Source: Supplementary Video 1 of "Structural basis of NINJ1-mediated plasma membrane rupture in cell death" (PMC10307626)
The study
The authors examine NINJ1, a 16-kDa plasma membrane protein, and what it does in cells undergoing programmed cell death, using microscopy, structural work, simulations and mutants.

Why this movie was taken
It is the wild-type half of a pair; the companion movie shows Ninj1-knockout cells treated the same way. The cells are primary mouse bone-marrow-derived macrophages (BMDMs), primed overnight with interferon-gamma and then transfected with purified E. coli LPS, a treatment used to activate the non-canonical inflammasome and trigger pyroptosis. Left panel: transmitted light (DIC, grey). Right panel: FITC-annexin-V (green), which binds phosphatidylserine exposed on the outer leaflet of the plasma membrane, overlaid with propidium iodide (PI, red), a DNA dye that cannot cross an intact membrane. Laser scanning confocal microscope, 63x oil objective, 37 °C. The printed clock (h:min) runs from 00:30 to 07:45; 88 frames, so about 5 min apart. Scale bar 20 µm. White arrows in some frames were added by the authors.

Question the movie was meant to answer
How do the shape and surface of a wild-type macrophage, and its annexin-V and PI signals, change over time after LPS transfection?

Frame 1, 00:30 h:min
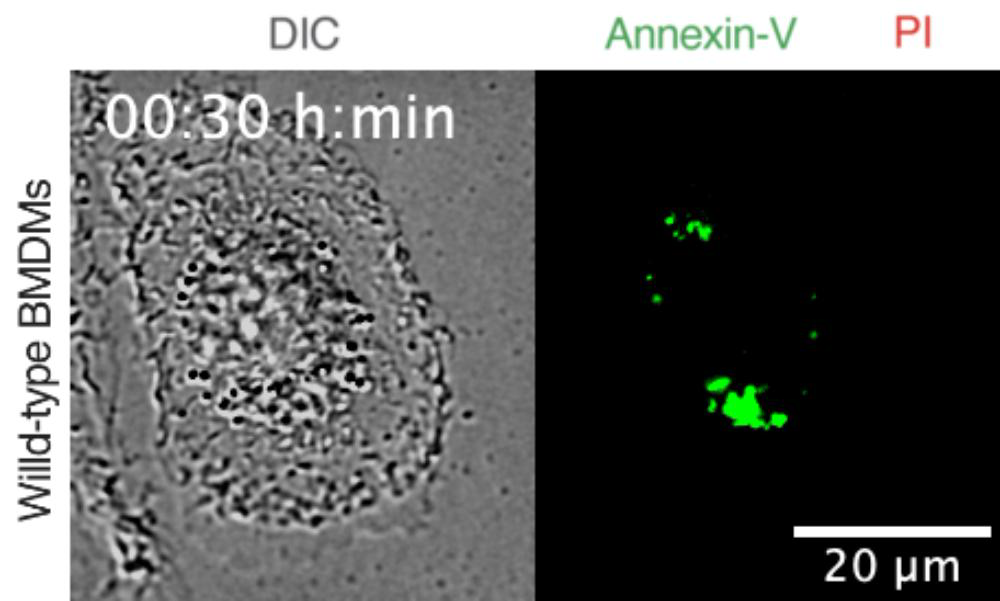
This primary macrophage is still intact and adherent, early in its response to LPS placed in its cytosol. Interferon-gamma priming is known to raise caspase-11 and guanylate-binding proteins. Caspase-11 senses cytosolic LPS and cleaves gasdermin D, whose fragments form plasma-membrane pores. Ion flux through these pores, including calcium entry, can drive scrambling that exposes phosphatidylserine, and PI is small enough to pass through them. PI entry therefore reports permeability, not necessarily rupture. NINJ1, a small plasma-membrane protein, acts after these pores in other work: it clusters and breaks the membrane open, releasing large cytosolic proteins. This wild-type cell shows the sequence with NINJ1 present, for comparison with the knockout.

At 00:30 the cell is broadly spread, about 30 by 45 µm, with a ruffled, irregular margin and a granule-rich centre, and it has no balloon-like swelling. Its nucleus excludes PI, so the membrane still blocks the dye. Annexin-V does not outline the cell, so widespread phosphatidylserine exposure has not begun. It marks only patches and dots that lie over the central granules; these are probably internalised annexin-V, or debris or transfection complexes taken up or stuck to the surface, though local exposure cannot be excluded. None of this shows whether caspase-11 is already active.

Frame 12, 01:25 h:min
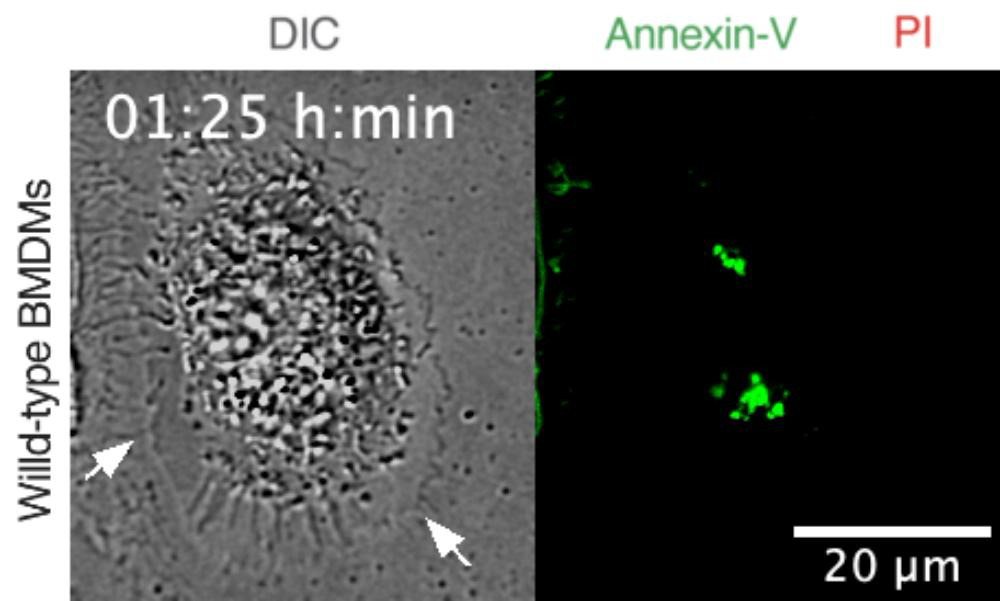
The macrophage is pulling its thick cytoplasm inward while its outer rim stays attached. Fine radial fibres lengthen along its lower edge, and by 01:25 the granular body has narrowed from about 30 to 24 µm. The ruffled rim gives way to a thin, smooth sheet reaching roughly the old footprint; the arrows probably mark its edge. Actomyosin contraction or loss of cortical support and ruffling could explain this. Early gasdermin D pore activity is possible, but shape alone cannot show it.

The nucleus still excludes PI and annexin-V does not outline this cell. The existing annexin-V patches shift with the granules without spreading over the surface, which favours internalised or stuck material.

The neighbour is further along: its retreating margin leaves fibres, and from about 01:15 annexin-V labels an edge and strands there. This probably reports exposed phosphatidylserine, without visible PI, and shows that the cells are not synchronised.

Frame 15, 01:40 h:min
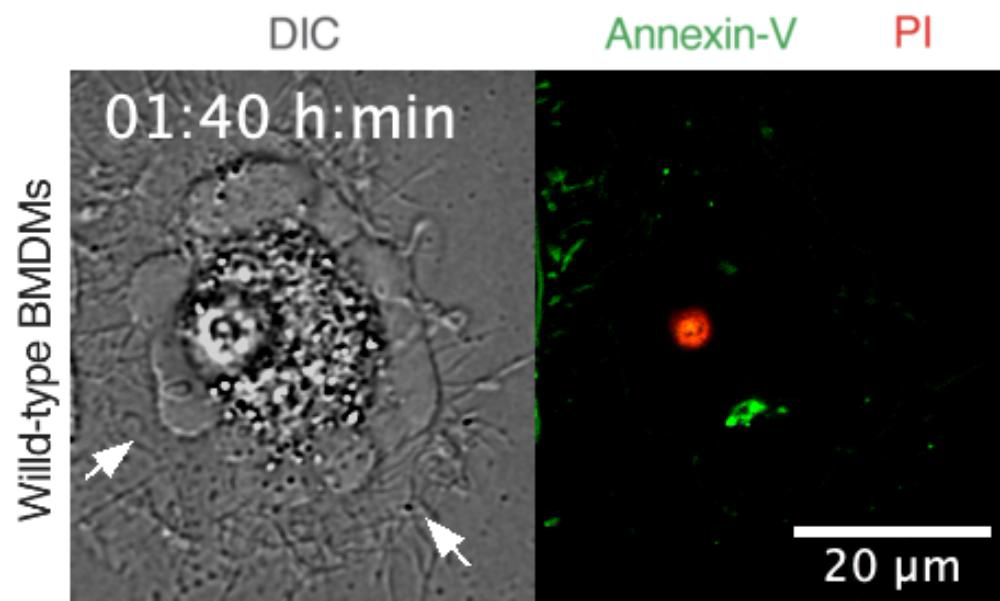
The macrophage has lost its barrier to PI and is ballooning. Its granular body first tightens to about 20 µm across by 01:35. The thin rim then still holds much of its old footprint, but its edge is already scalloped between retraction fibres while PI is still excluded. By 01:40 the rim has drawn in, and broad, smooth, granule-free blebs surround the body. In the same gap the nucleus rounds up, shrinks from about 7.5 to 6 µm across in DIC, and takes PI for the first time. Nuclear rounding and condensation also accompany barrier loss in other pyroptotic macrophages (PMC6294780).

PI entry and blebbing arise within one 5-min gap, so their order is unresolved. Gasdermin D pores are the likely cause: they would admit PI, and ions and water would then swell membrane freed from its actin cortex. The persisting blebs show a membrane still able to enclose fluid at this scale, but PI entry cannot tell pores from NINJ1-dependent lesions.

Annexin-V shows only faint dots and traces around the cell, not continuous bleb outlines, so phosphatidylserine exposure is at most beginning. The fading upper patch has probably left the confocal plane.

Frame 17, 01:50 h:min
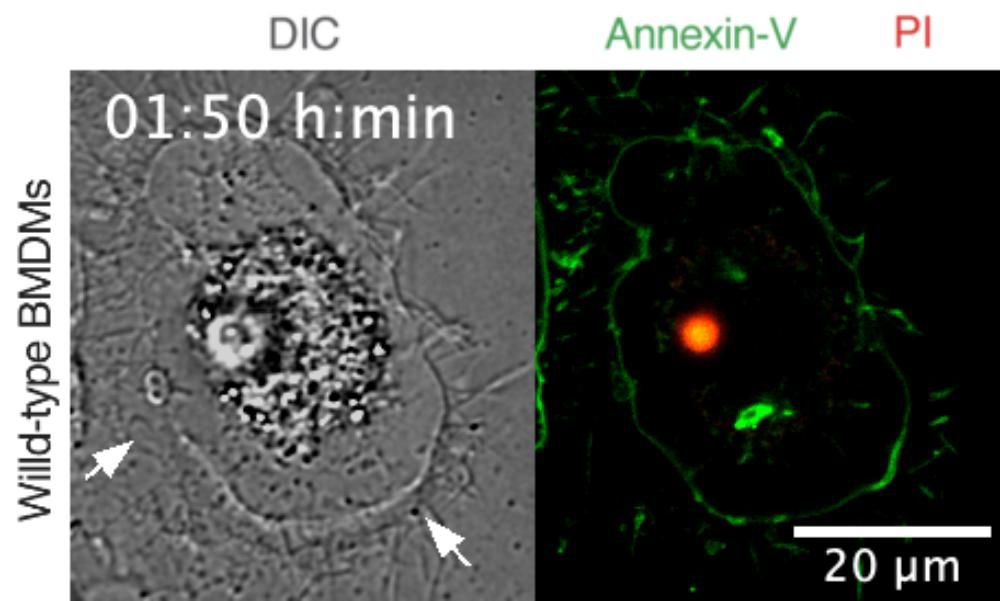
The separate blebs have merged into one ballooned envelope, and the plasma membrane now exposes phosphatidylserine all around it. By 01:45 a smooth, nearly continuous surface about 30 by 40 µm surrounds the granular body, which stays near 20 µm; growth then almost stops. Water entry probably lifted membrane off its cortex, while granules and nucleus remained held by residual cytoskeleton. Beside the envelope a small elongated bleb at 01:45 pinches into a double-ringed body by 01:50, which could be a vesicle forming from the membrane.

Annexin-V first traces the outline at 01:45 and strengthens by 01:50, also marking retraction fibres. Visible exposure therefore follows PI entry here, fitting calcium-driven scrambling after pore opening, though annexin-V reaching the inner leaflet through large lesions could look similar. Faint rings on the outermost vesicles appear from 01:45 in the PI signal, and weak annexin-V joins among the granules by 01:50. The annexin-V might be early entry; the PI rings could be nucleic acid on vesicles or their own fluorescence.

The nucleus fills more evenly, and its PI-stained section widens from about 3.4 to 4.0 µm, still narrower than the nucleus in DIC. Dye filling and a thin optical section could explain that. The envelope's DIC contrast weakens, perhaps because its contents are diluting or leaking. It still holds its broad shape, but that cannot exclude NINJ1-dependent lesions too small to see.

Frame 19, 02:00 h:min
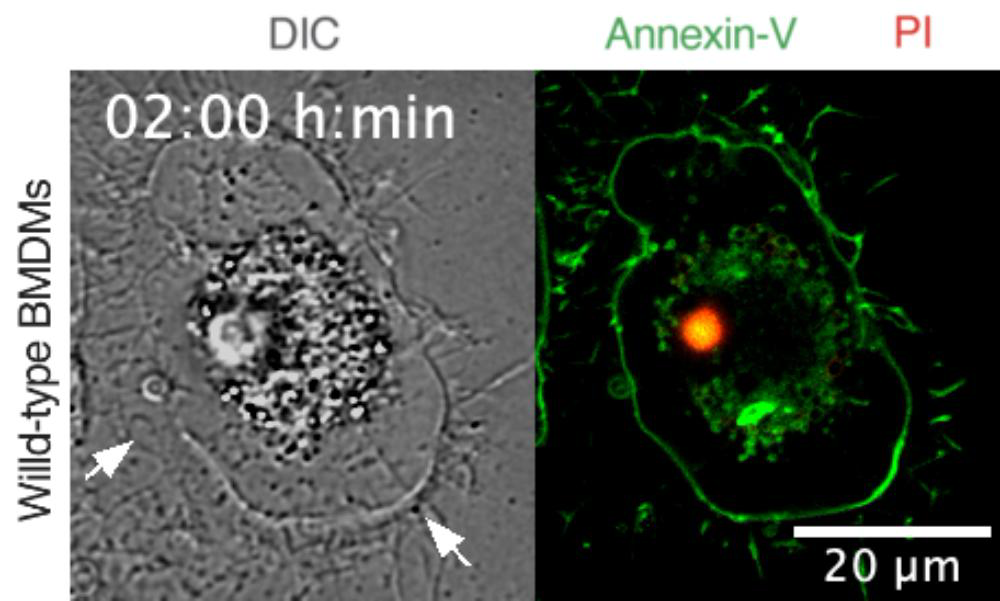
The macrophage now lets a protein into its interior: annexin-V, about 36 kDa, reaches the organelles. Faint specks at 01:50 become labelled granules around the rim of the granular body by 01:55. By 02:00 many small rings outline individual vesicles, while the centre remains darker, which fits entry from outside. This supports the earlier suspicion of early entry. Annexin-V probably binds phosphatidylserine on the cytosolic face of endosomes and lysosomes. That binding needs high calcium, so extracellular calcium has probably flooded in too.

The envelope's annexin-V signal also strengthens, and inner-leaflet binding may now contribute. Its outline barely moves and looks continuous, so the opening is below this resolution and the membrane neither tears visibly nor collapses. Barrier loss and loss of shape are therefore separate here.

Annexin-V entry alone is not a sign of NINJ1. In the companion Ninj1-knockout cell, annexin-V also labels membranes inside the balloon as soon as PI is strong in the nucleus. Gasdermin D pores about 21 nm wide (PMC8748731) should admit a protein this small. NINJ1-dependent lesions could still add to the leak in this cell.

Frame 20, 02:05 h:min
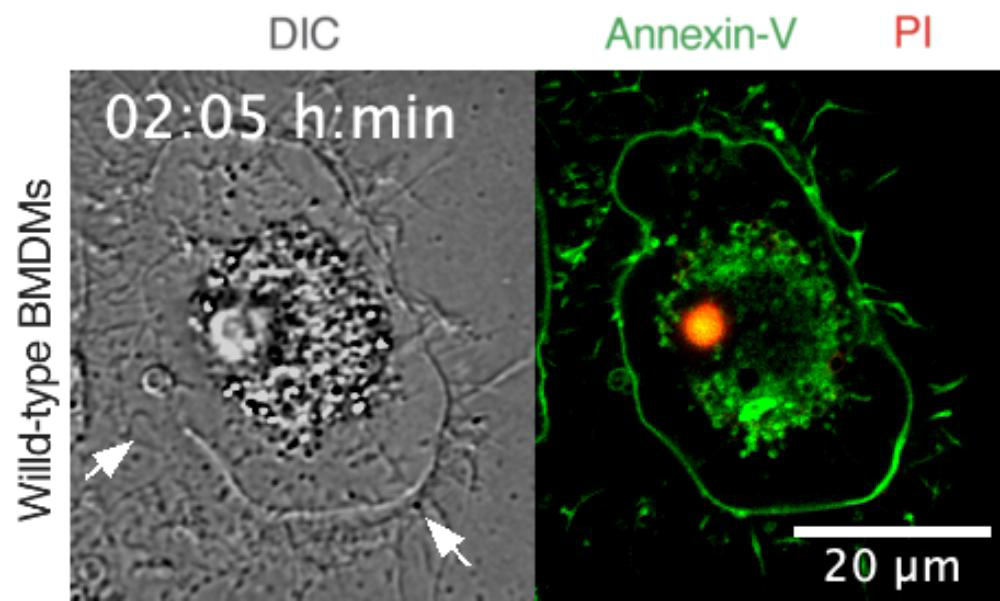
Annexin-V keeps entering the macrophage and binding its internal membranes. Labelling strengthens on most vesicles of the granular body and now reaches its centre as a weak, speckled signal, while the organelle-free space beneath the envelope stays dark. The signal is therefore mainly protein held on membranes rather than free in the fluid. A protein this small would normally diffuse 10 µm within seconds, so the minutes-long inward spread is probably limited by passage through the plasma membrane and by capture on the outer organelles.

A round body about 2 µm wide beside the nucleus remains unlabelled. Its brighter surroundings probably reveal an existing vacuole or lipid droplet rather than a new one.

The nucleus stays about as bright with PI, and the envelope keeps its continuous outline apart from a slight inward shift at its lower edge. Protein entry is thus progressing without visible tearing or collapse. This fits persistent small lesions but does not separate NINJ1 from gasdermin D.

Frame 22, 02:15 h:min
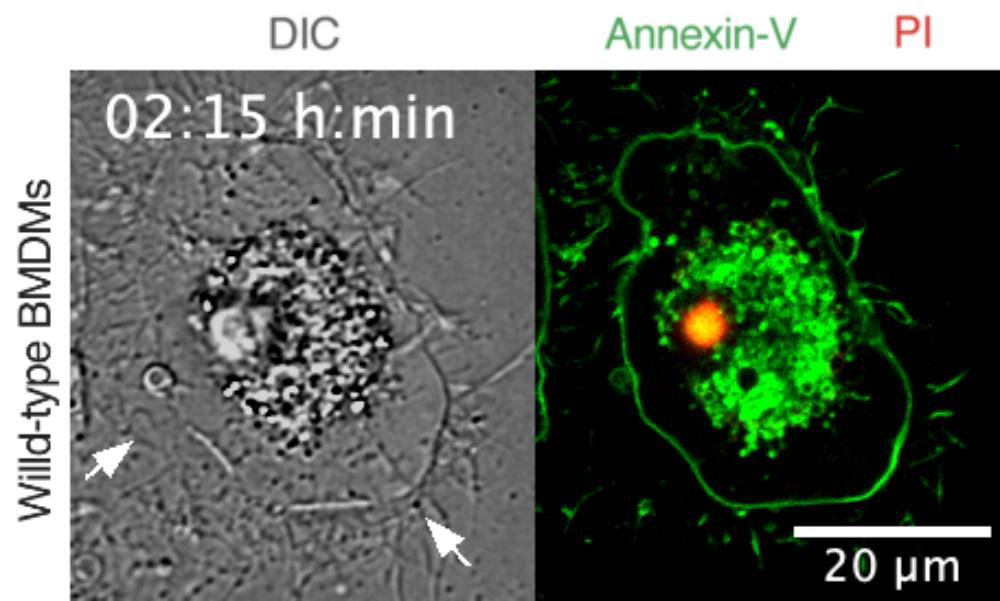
The macrophage's organelles are now accessible to annexin-V throughout the granular body. The dim centre seen at 02:05 brightens steadily through 02:10, and by 02:15 it is nearly as strongly labelled as the rim. Many vesicles still appear as rings with dark lumens, so annexin-V is probably coating their cytosolic faces while their own membranes remain largely sealed. The round body beside the nucleus stays unlabelled, and the fluid beneath the envelope stays dark, as expected if protein accumulates by binding membranes.

The envelope is becoming almost invisible in DIC, with its lower edge reduced to short segments, yet annexin-V still traces it continuously. The membrane therefore persists while its optical contrast with the medium falls, probably because soluble cytosol is leaking out, though flattening could contribute. Its upper and lower edges creep inward by only about half a micrometre each, suggesting that swelling has ended, without collapse. This strengthens the case for persistent protein-passing lesions, but still does not identify NINJ1 as their cause.

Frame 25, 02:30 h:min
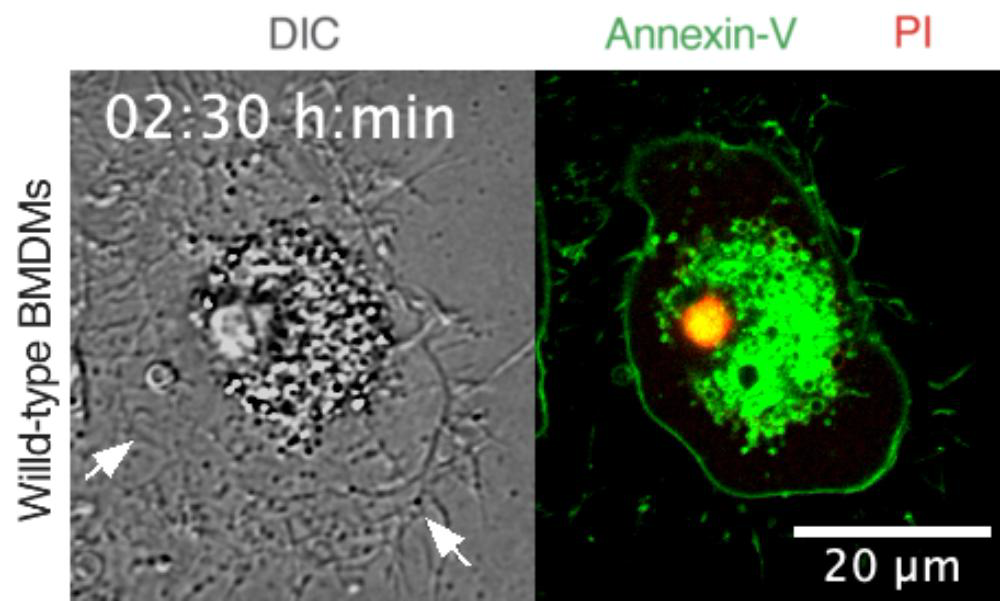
The macrophage's envelope is still enclosing material even as its contents thin out. A faint PI haze appears beneath the membrane, barely visible at 02:20 and clearer by 02:30, while the medium outside stays black. Free PI should be similarly dim on both sides, so something inside is probably binding it: cytosolic RNA, including ribosomes, or chromatin beginning to leave the nucleus. The sharp boundary suggests these bulky complexes escape slowly, if at all, whereas annexin-V gets in.

The nucleus does not visibly lose DNA, so the source of the haze is unresolved. Its PI-stained section widens from about 4.6 to 5.2 µm in these 15 min. The condensed chromatin may be starting to loosen, but brighter PI or a change in optical section could also widen it.

Annexin-V keeps accumulating on organelles until their signals merge, yet peripheral vesicles remain hollow rings, so many organelle membranes still appear sealed.

The envelope's lower edge fades from DIC, leaving only its right-hand part faintly visible, and draws inward by about 1 µm; the top moves less. Annexin-V still tracks it. This slow shrinkage fits continued loss of soluble cytosol and osmotic swelling pressure through small lesions. NINJ1 remains a candidate, not a conclusion.

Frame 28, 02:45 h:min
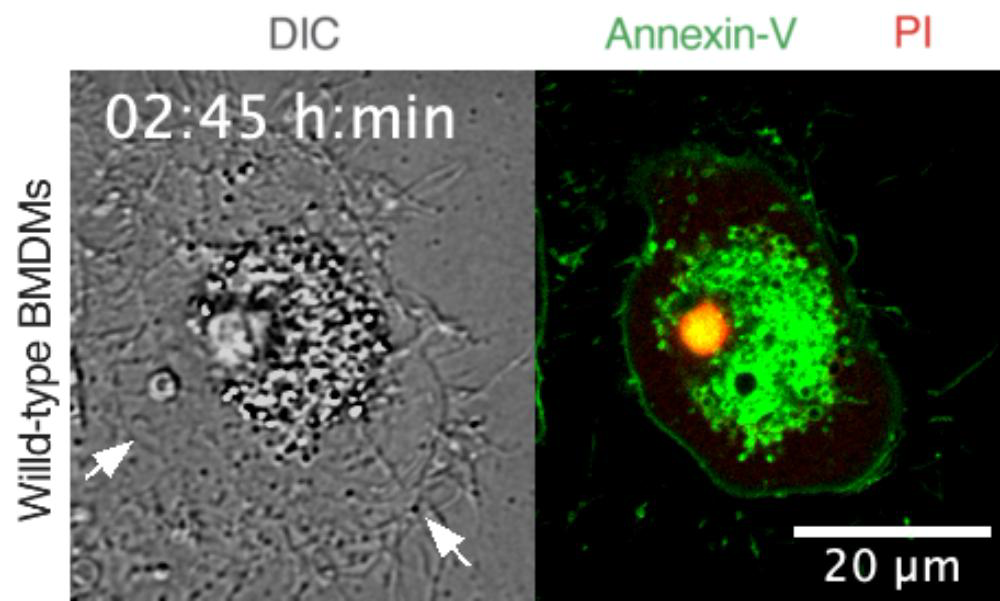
The macrophage's balloon is now deflating measurably. Relative to the organelles, its lower edge draws in by about 1.7 µm by 02:45, and the outlined area falls by roughly a tenth in 15 min, without a resolvable tear. Loss of soluble contents and of the pressure they held would explain this. The PI haze beneath the envelope brightens steadily while the medium stays dark, supporting PI bound to retained material, probably cytosolic RNA or ribosomes, though chromatin leakage remains possible. The nucleus stays bright and compact, so no large loss of DNA is evident.

The envelope no longer gives a crisp annexin-V line everywhere: its upper and lower-right borders dim and broaden into soft bands about 1-2 µm wide. The membrane there probably now slopes through the optical plane, as it would if the balloon were losing pressure and flattening, but a focus change could look the same and could exaggerate the shrinkage.

Annexin-V build-up on organelles has stopped and dims modestly, revealing more hollow vesicles. Binding may have saturated, and focus or loss of bound protein could explain the fall. Many vesicle membranes therefore still appear to exclude the protein. Nothing within these frames separates NINJ1 lesions from gasdermin D pores.

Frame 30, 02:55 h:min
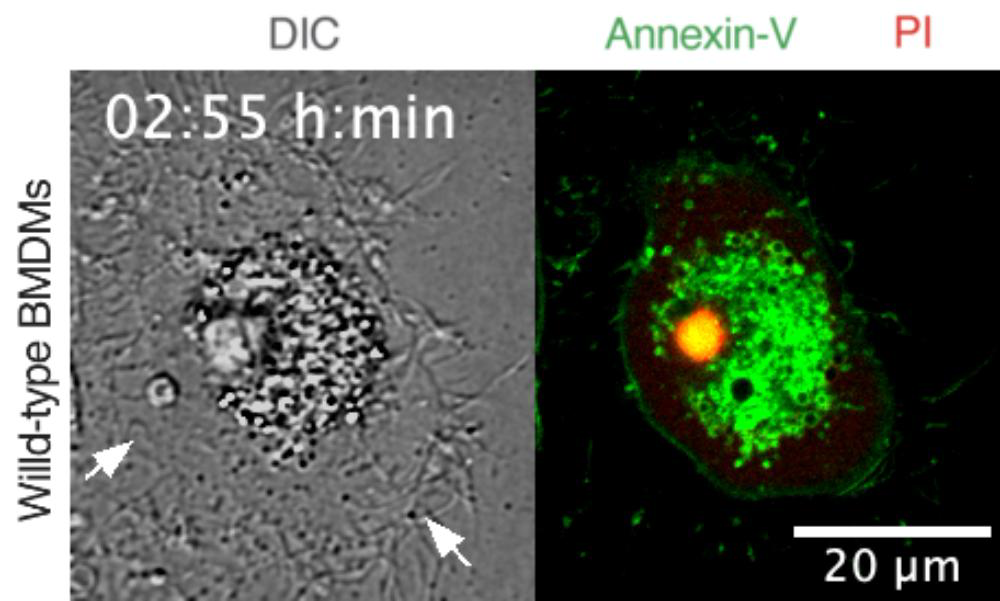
The ruptured-barrier state continues: PI keeps accumulating in the macrophage's cleared cytoplasm while the balloon goes on deflating, with no tear resolved. The haze strengthens through 02:50 and 02:55 while the medium stays dark, so more dye is binding material held inside the envelope. RNA or ribosomes remain the likeliest targets. The nucleus stays compact and similarly bright, so DNA release is neither shown nor excluded.

Annexin-V dims on the envelope, the organelles and the retraction fibres outside the cell. Bleaching alone is a doubtful cause, because organelles in the companion knockout cell, imaged as often, keep almost all their annexin-V for hours. A focus change could dim everything here, and annexin-V or the membranes carrying it could be coming away. The knockout's envelope line also fades while its balloon keeps its shape, so a fading line is not in itself evidence of rupture. Many vesicles are still hollow rings.

The envelope's edge grows fainter and softer, especially around the right lobe, which draws in by roughly half a micrometre relative to the organelles. This is compatible with continued flattening, but is near the limit of what can be measured because the whole field drifts. Lesion identity remains unresolved.

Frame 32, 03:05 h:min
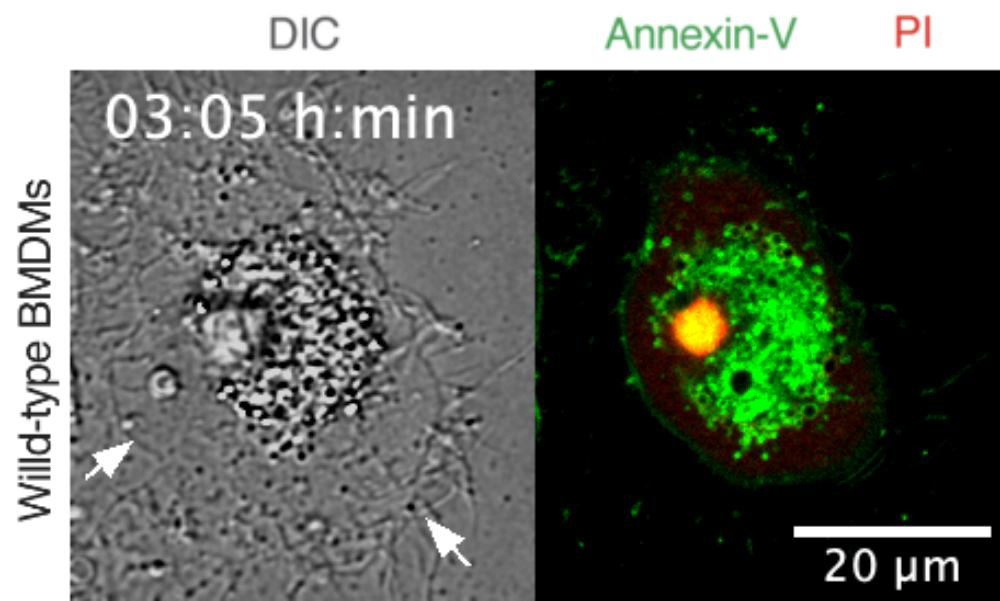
The dead macrophage's envelope is slowly deflating, with no sudden burst in these frames. After allowing for the upward drift of the whole field, its lower edge and right lobe draw in by roughly 0.5-1 µm relative to the organelles, mostly by 03:05, while the left side barely moves. The right lobe pulls away from faint annexin-V-marked strands outside it, which supports real retraction. Continued loss of soluble contents through persistent small lesions would lower the pressure holding this unsupported membrane out. The altered granule contrast also indicates a focus shift, so part of the movement could come from sampling a sloping edge at another height.

The PI haze under the membrane grows a little stronger and still ends at the envelope, so PI-binding material, probably RNA, is still retained. The nucleus also looks somewhat brighter, and its PI-stained section widens from about 5.3 to 5.7 µm; the same focus shift could cause that, and there is no sign of DNA loss. Annexin-V on the envelope fades further, through focus or loss of bound protein, and many vesicles remain hollow rings.

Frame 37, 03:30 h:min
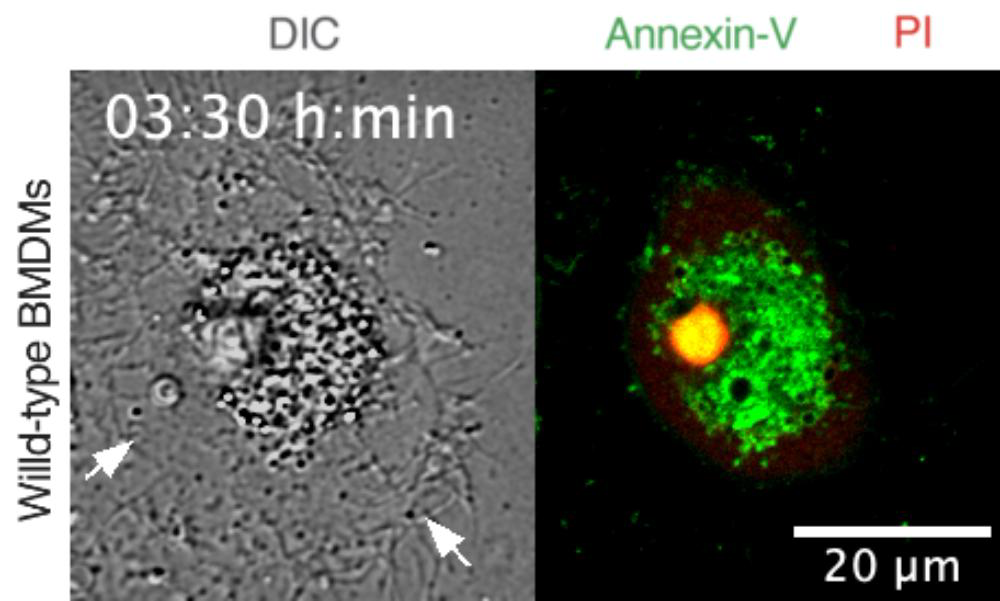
The dead macrophage's envelope keeps deflating, still without a visible tear. Relative to the organelles, its lower edge and right lobe draw in gradually by about another 1 µm by 03:30, while the left side moves less. This extends the earlier retraction and fits membrane slackening as soluble contents and osmotic pressure are lost. The sloping edge could still exaggerate it if focus has shifted. Annexin-V barely outlines the envelope now, but it also fades on outside strands and organelles, so this does not show that the membrane has disappeared.

The PI haze brightens slightly and ends where the envelope should be. Shrinkage may be concentrating trapped PI-binding material, probably RNA or ribosomes, though continued dye binding would look the same. The nucleus looks rounder and broadens from roughly 5.7 to 6.1 µm, continuing its earlier widening. Its chromatin may be loosening, but brighter PI or a different optical section could explain so small a change. No DNA is seen escaping, and many vesicles remain hollow rings.

